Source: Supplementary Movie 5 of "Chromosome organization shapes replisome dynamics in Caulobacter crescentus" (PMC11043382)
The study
The authors use time-lapse fluorescence microscopy of live Caulobacter crescentus, a bacterium with one circular chromosome replicated once per cell cycle, to study how the two sister replisomes (the DNA-copying machines, one per chromosome arm) are arranged during replication.

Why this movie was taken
It films the flip1-5 strain (CB15N background), in which a chromosome segment (+3611 to +4038 kb) is inverted. This puts a parS site on the left arm, about 427 kb from the replication origin, and alters how the two arms align. The cells express SSB-sfGFP, a fluorescent single-stranded DNA-binding protein used as a replisome marker, from a xylose-inducible promoter. Cells lie on an M2G agarose pad at 28 °C. Single panel: phase contrast in grey (cells dark), with the fluorescence apparently overlaid in cyan. One frame every 2 min; printed clock 00:00 to 03:18 h:min. Scale bar 10 µm.

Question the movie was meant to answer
How is the SSB signal distributed inside flip1-5 cells, and does this change over time as the cells grow?

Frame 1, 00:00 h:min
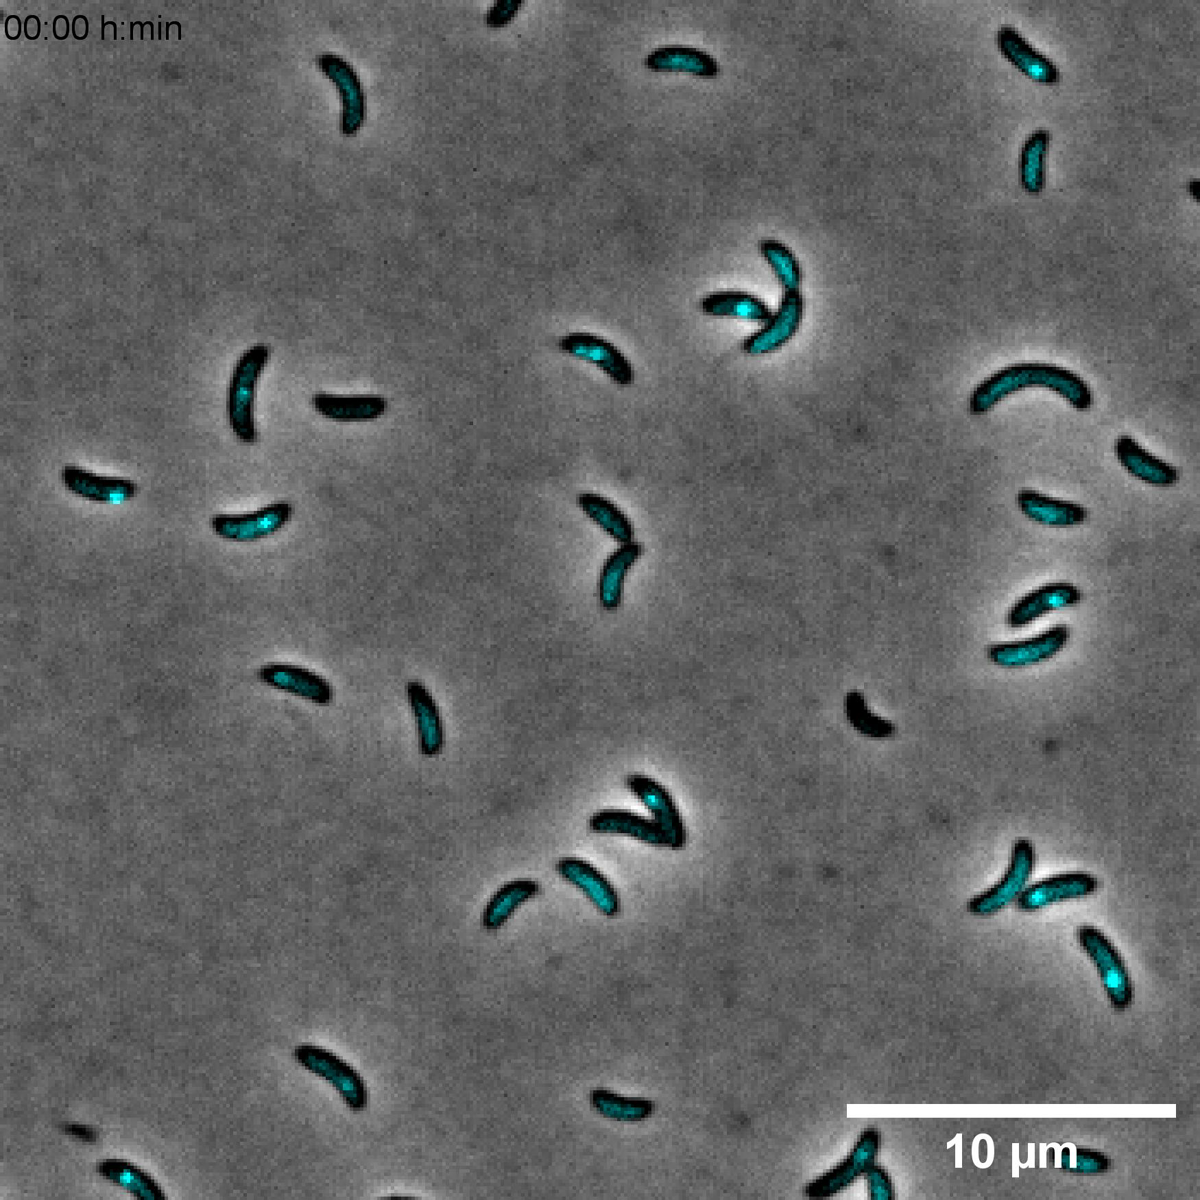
Each crescent-shaped Caulobacter cell carries one circular chromosome, which two replisomes copy outward from the origin along the left and right arms. SSB coats the single-stranded DNA exposed at the forks, so SSB-sfGFP gathers into foci where replication is active and is spread through the cytoplasm where it is not. In wild-type cells, ParB bound to parS near the origin tethers that region to the old pole. After replication starts, ParA draws one parS copy to the opposite pole, while the replisomes move toward midcell. SMC also loads at parS and zips the two arms together, so loci equally far from the origin lie side by side. In flip1-5, parS sits on the left arm, about 427 kb from the origin. The locus that is anchored and segregated is no longer where replication begins, and in non-replicating flip1-5 cells arm alignment starts from the moved parS instead (PMC5583512). Two forks equally far from the origin should then no longer face each other. The movie tests whether the sister replisomes stay together or separate.

At the start, the population is mixed. Several short cells, about 2.5 µm long, hold one bright SSB focus, often nearer one pole, so they are probably replicating; a few may have a second, fainter spot. Many others show only diffuse SSB, consistent with swarmer cells that have not begun replication. A cell about 4 µm long also looks mostly diffuse, but one frame cannot tell its stage. Total signal also varies, with one cell almost dark, probably reflecting uneven expression from the xylose promoter.

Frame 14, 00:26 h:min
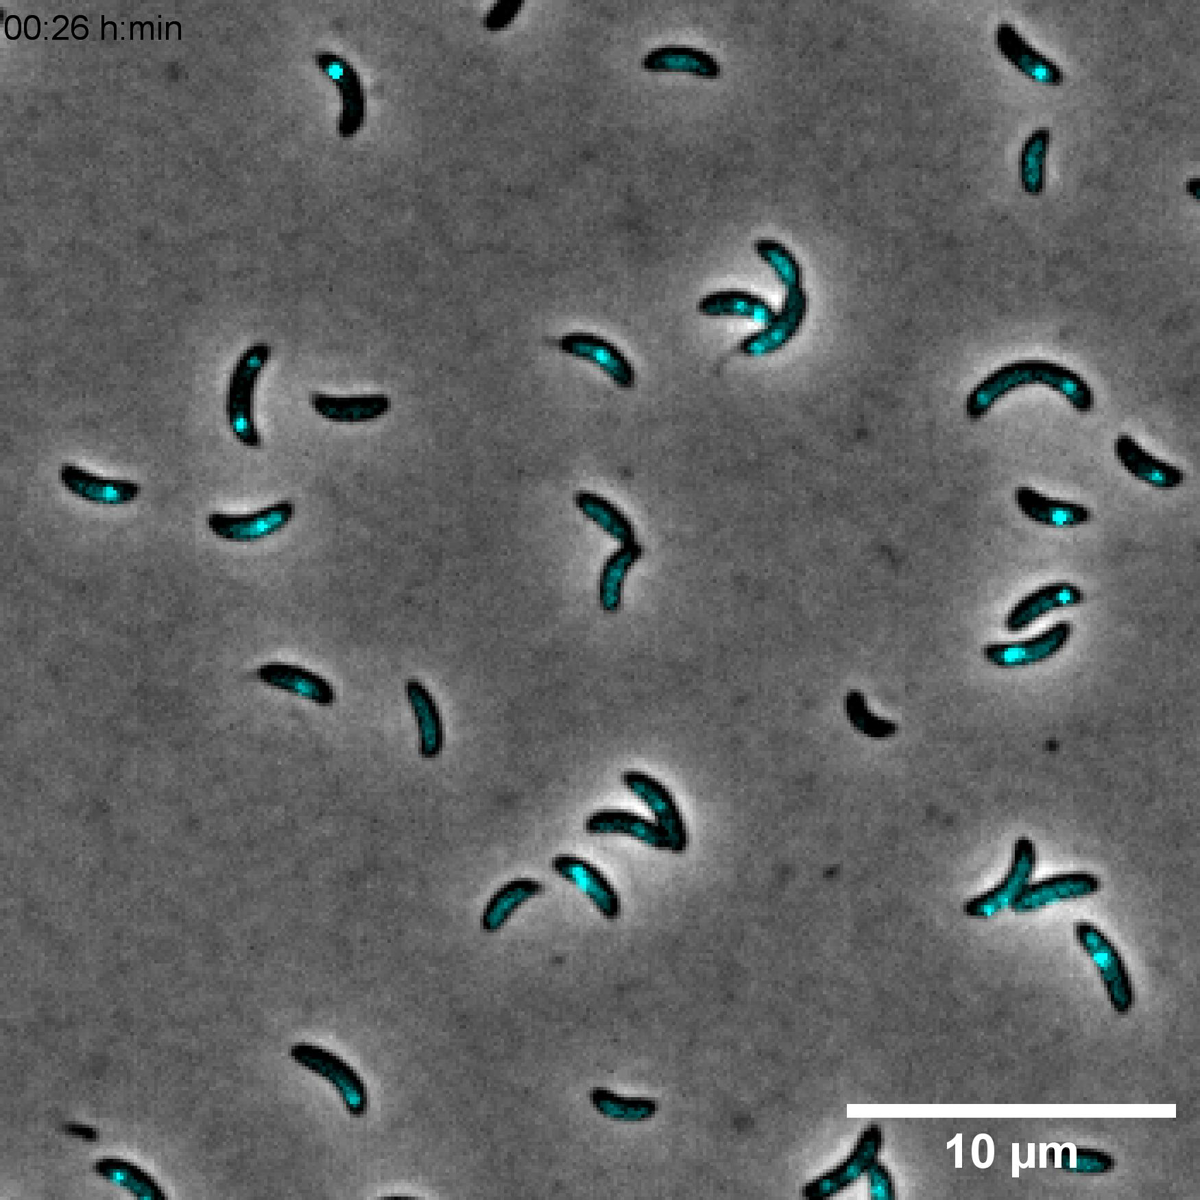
More cells are now copying their chromosomes. Several that began with diffuse SSB have assembled foci, as expected when DnaA opens the origin and new forks expose single-stranded DNA. Two neighbouring short cells gained a focus within about 4 to 8 min and kept it. Another did so by 00:16, with the focus about 0.8 µm in from one pole. A start this far from the pole would fit an origin held inward because parS, not the origin, is the anchored site, but that is a guess. Other cells stay diffuse, so entry into replication remains asynchronous.

A few cells now show two spots. In one, a single bright focus gave way late in the interval to two separated spots; another has a bright focus near one pole and a weaker one toward the other. The 4 µm cell has held a focus since 00:02 and now has spots about 3 µm apart, one toward each end. These are probably sister replisomes moving apart on different arms, although a second replication round is not excluded.

Some foci fade and return, so diffuse SSB in one frame does not prove that replication is absent. Cells elongate only slightly, and none visibly divides.

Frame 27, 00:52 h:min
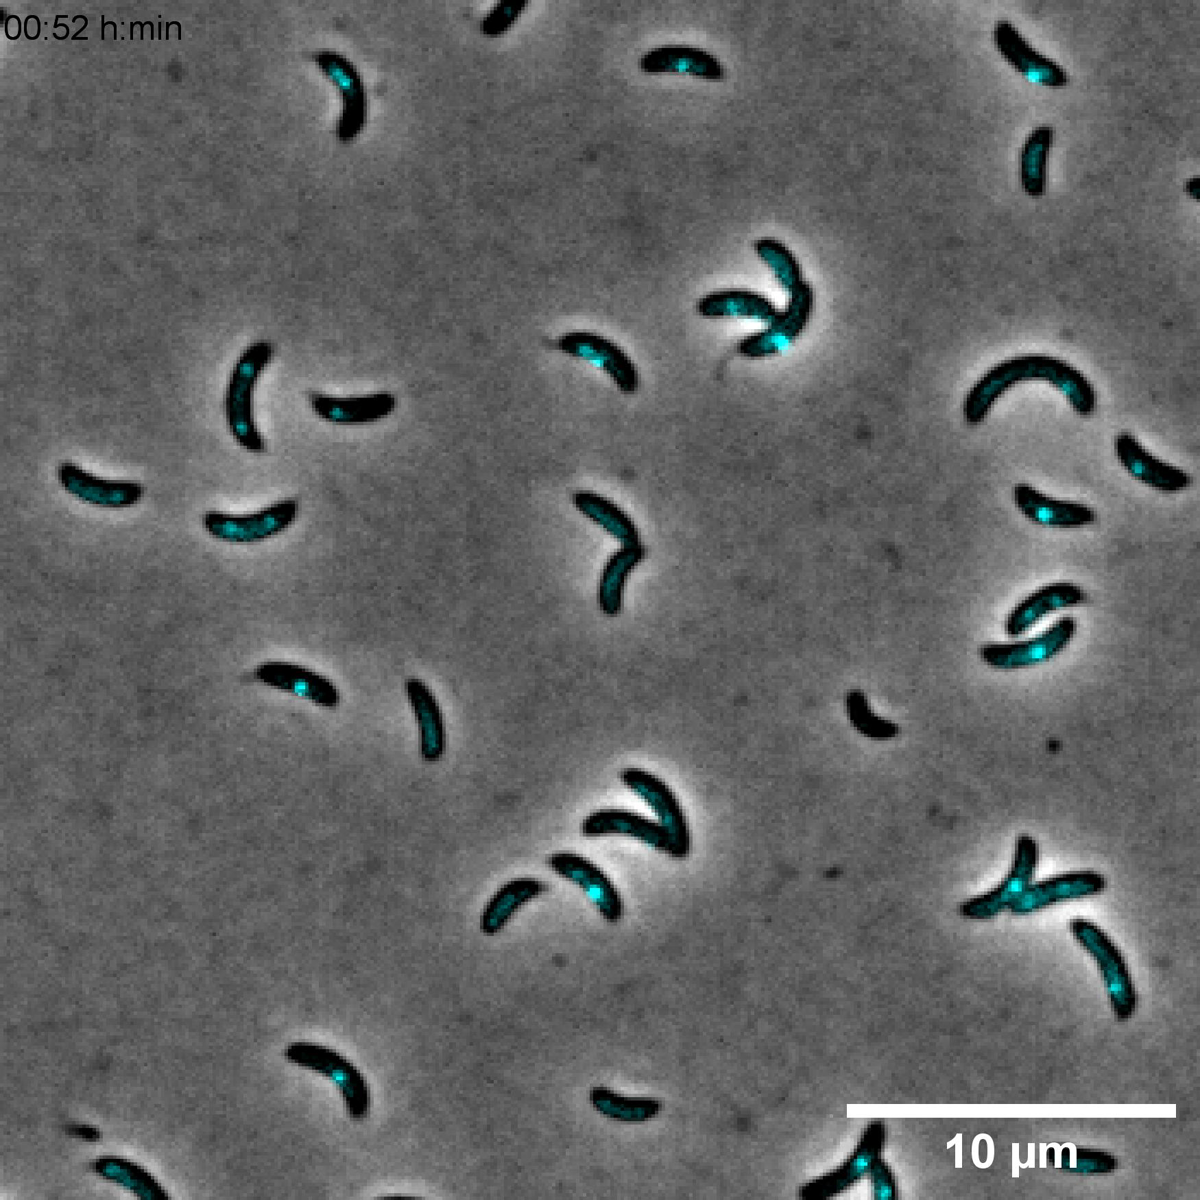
Replication is now under way in more cells, and in some the two sister replisomes are moving apart and staying apart. The clearest case is the long arched cell, where two SSB spots sit roughly 3 µm apart, one toward each end, through most of the interval. In the crescent cell beyond the opposite side of the field, the spots reach about 2 µm apart. One of two neighbouring cells lying side by side starts later: its single focus drifts along the cell, and by 00:46–00:48 a second spot lies about 1 µm or more behind it. Where only one spot shows there, as at 00:50–00:52, it keeps its own place instead of moving to the middle, so its partner has dimmed or left focus and the forks have not met. With parS displaced, arms aligned around the wrong point could keep the forks out of register, and pulling on the left arm could add to it; the movie shows neither cause directly.

Two cells that were diffuse or nearly so now hold clear foci, one near midcell and one nearer a pole. In several others the focus has moved inward from a pole, as replisomes normally do. A cell without a focus in this frame had a bright one 2 min before, so this is probably flicker, not completion.

Growing cells lengthen by up to roughly 10%, without visible division. The almost dark cell also lengthens a little, so it is probably alive and slow, with little reporter.

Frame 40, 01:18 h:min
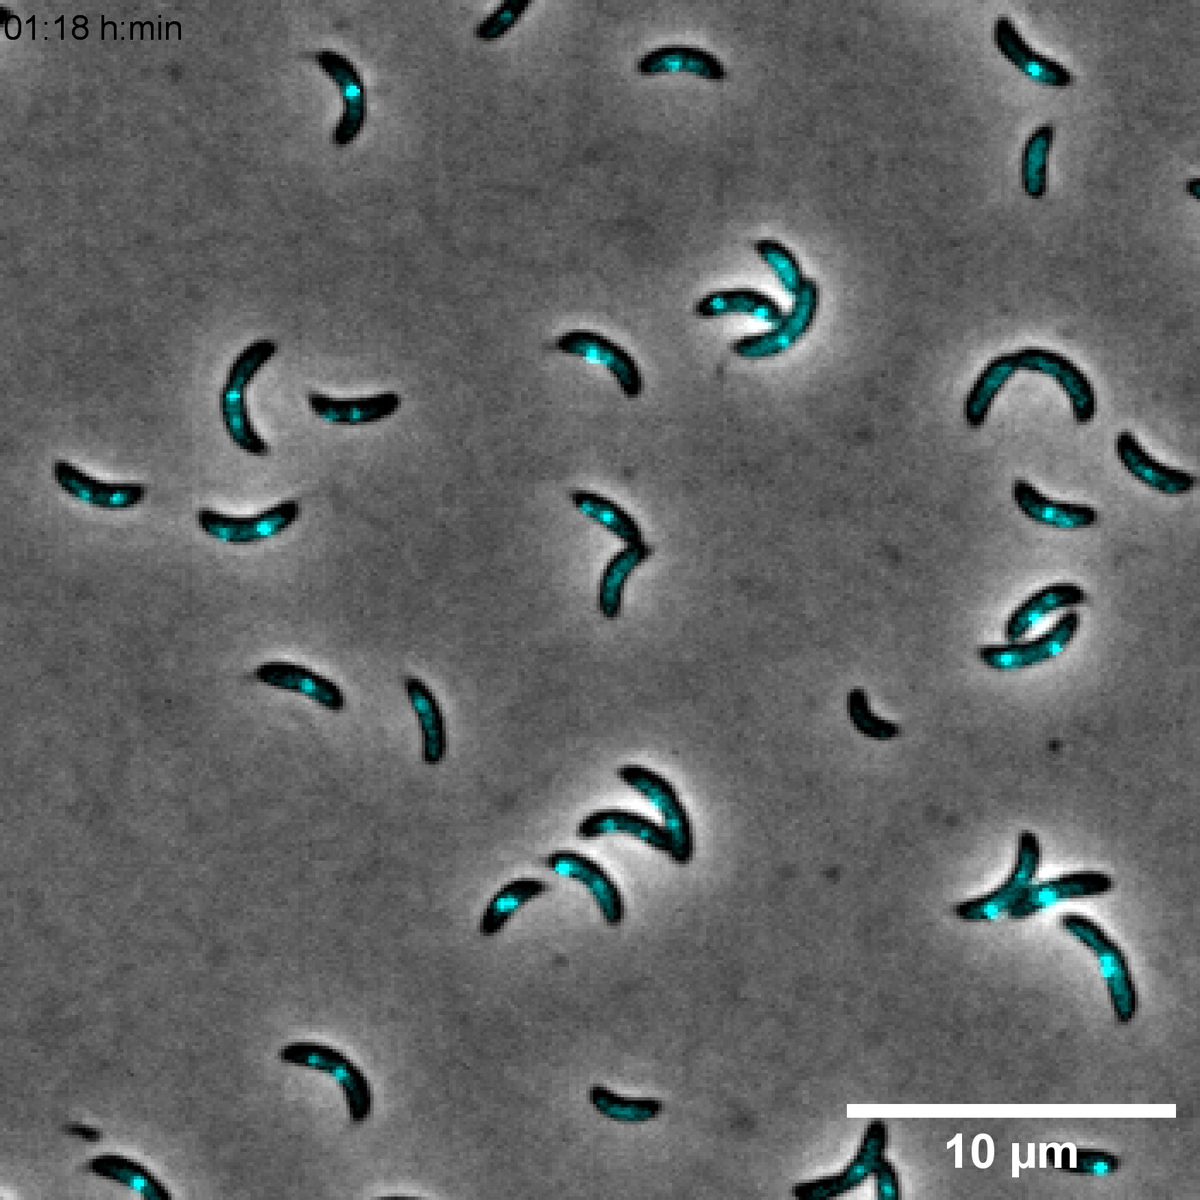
The sister replisomes are now spending long stretches apart in some cells and closing up in others. In the lower cell of the side-by-side pair, SSB forms two spots about 1 to 1.7 µm apart through much of the interval. Their brightness varies and one sometimes dominates, but each keeps to its own half of the cell. In the inverted strain, arms aligned around the displaced parS, or the left-arm fork being carried with parS, could hold the forks apart. SSB marks both forks alike, so their arm identity remains a guess.

Replication is also starting in new cells. In a touching end-to-end pair, one cell assembles a focus near its outer pole by 01:02 while its neighbour stays diffuse, and two other isolated cells gain foci between about 01:06 and 01:14, so initiation follows each cell's own cycle.

The long arched cell does the reverse: its two spots, nearly 3 µm apart at 00:52, draw in to about 1.2 µm by 01:06, both toward midcell, and are gone by 01:10. SSB stays largely diffuse, and a slight notch appears near midcell at 01:18. Its forks have probably converged on the terminus, finished copying and left the cell free to begin constricting.

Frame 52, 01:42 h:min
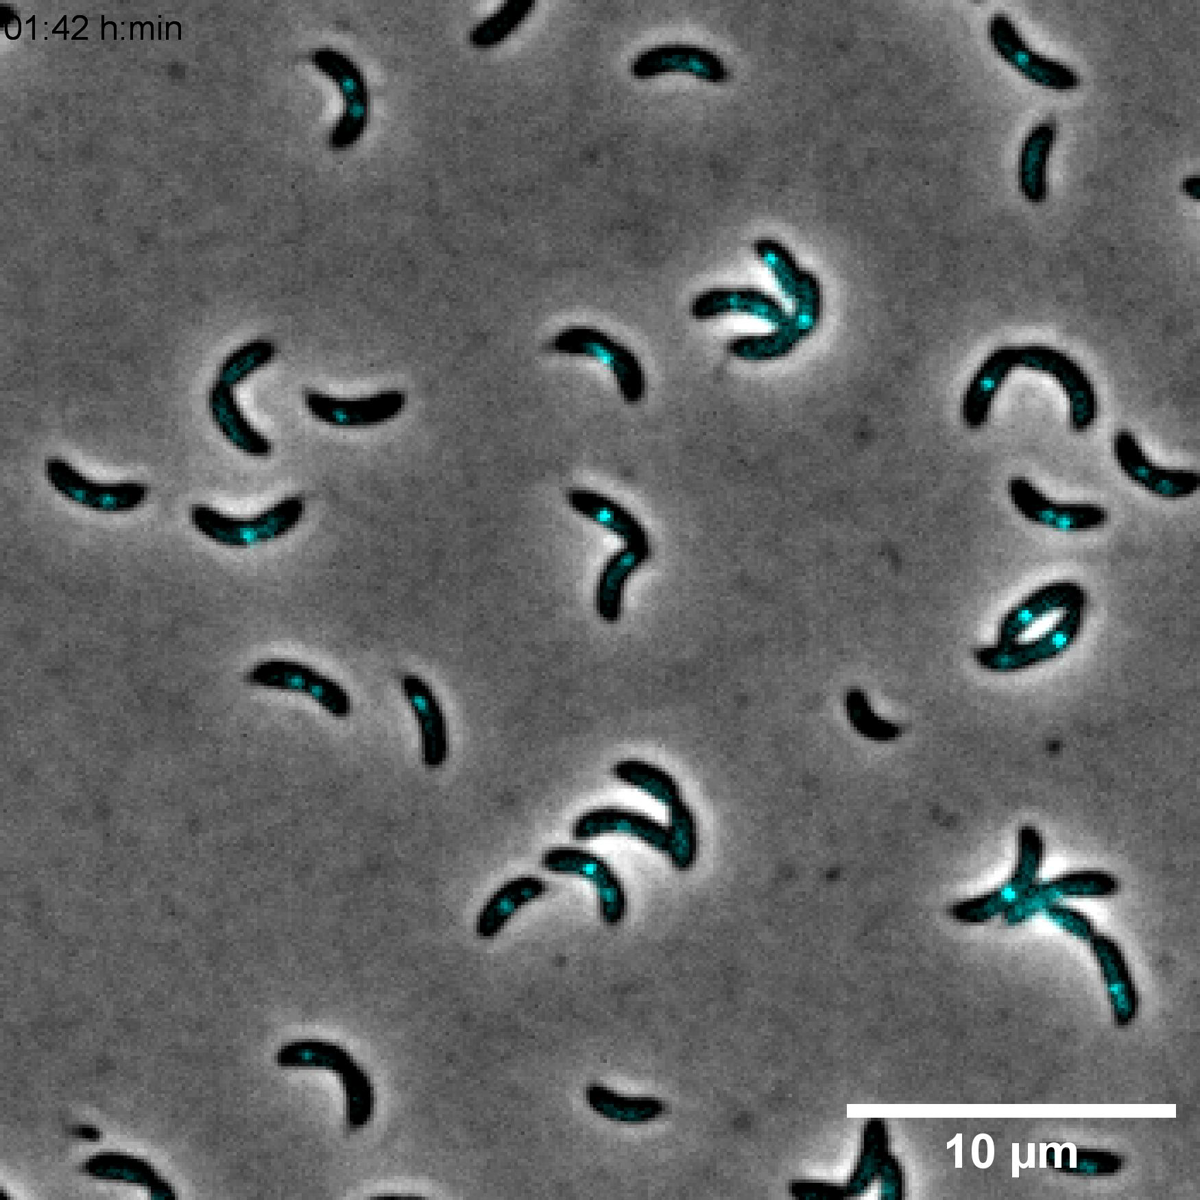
Several cells are now moving from chromosome copying to division. One crescent cell with a bright midcell focus at 01:18 loses it by about 01:26, stays largely diffuse, and kinks sharply at midcell by 01:42. The long cell below the crossed cells also loses its bright focus by about 01:24, then lengthens and constricts. Its forks have probably finished and FtsZ is now closing the cell. In another cell, SSB spots that had been more than 1.5 µm apart have become one bright focus by about 01:34, as if its forks are also closing on the terminus.

In the long cell since 01:38, and on and off in the arched one since about 01:24, SSB gathers again in only one half. This fits Caulobacter's asymmetry: the stalked half can reinitiate at once, while CtrA blocks the swarmer half. No stalk is resolved there, so which half is which remains a guess.

Elsewhere the diffuse partner of the end-to-end pair gains a focus at 01:40, at the end touching its neighbour, nearly 40 min after that neighbour did. The lower cell of the side-by-side pair still holds two distant SSB spots of changing brightness, so separation there is sustained, whereas a few other cells show a single focus almost throughout.

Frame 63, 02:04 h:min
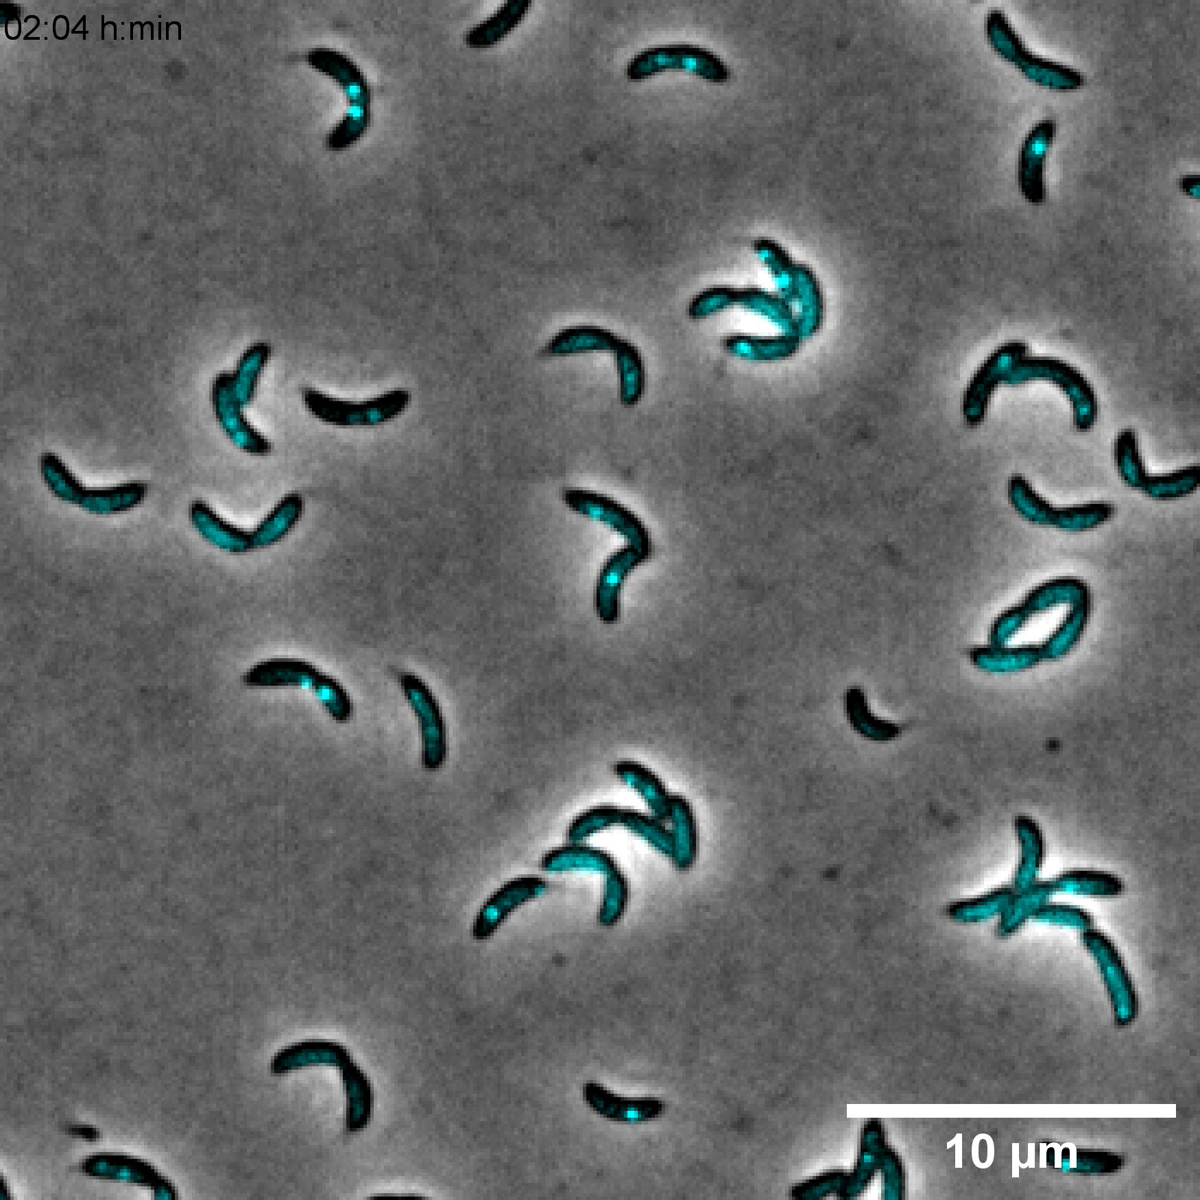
Many cells are now finishing replication almost together, probably as the two forks meet at the terminus; about nine lose their foci between 01:44 and 02:04. In several, such as the short cell below the arched one, separate SSB spots give way to one bright focus, which then vanishes within 2 to 4 min, as expected when SSB is released from single-stranded DNA. The cytoplasm also brightens, but diffuse SSB starts to rise at about 02:00–02:04 in cells that are still copying too, so part of this is probably more reporter, and the loss of the focus is the better sign. The lower of the two cells curved against each other finishes by 01:56. So even where sister replisomes had been apart, they probably reunite before termination. Most of these cells then kink or notch near midcell, consistent with FtsZ-driven constriction.

The kinked crescent and the arched cell go further: their halves slide past each other, so the daughters have probably separated. In the crescent, a focus forms in one half from about 01:54. In the arched cell, the second half gains a focus at 01:50, some 25 min after the first, and foci recur in both halves to 02:04. One-sided reinitiation there was therefore a head start, not a block.

Two short cells assemble bright foci, probably entering S phase, and the late focus in the end-to-end pair persists, supporting true initiation there.

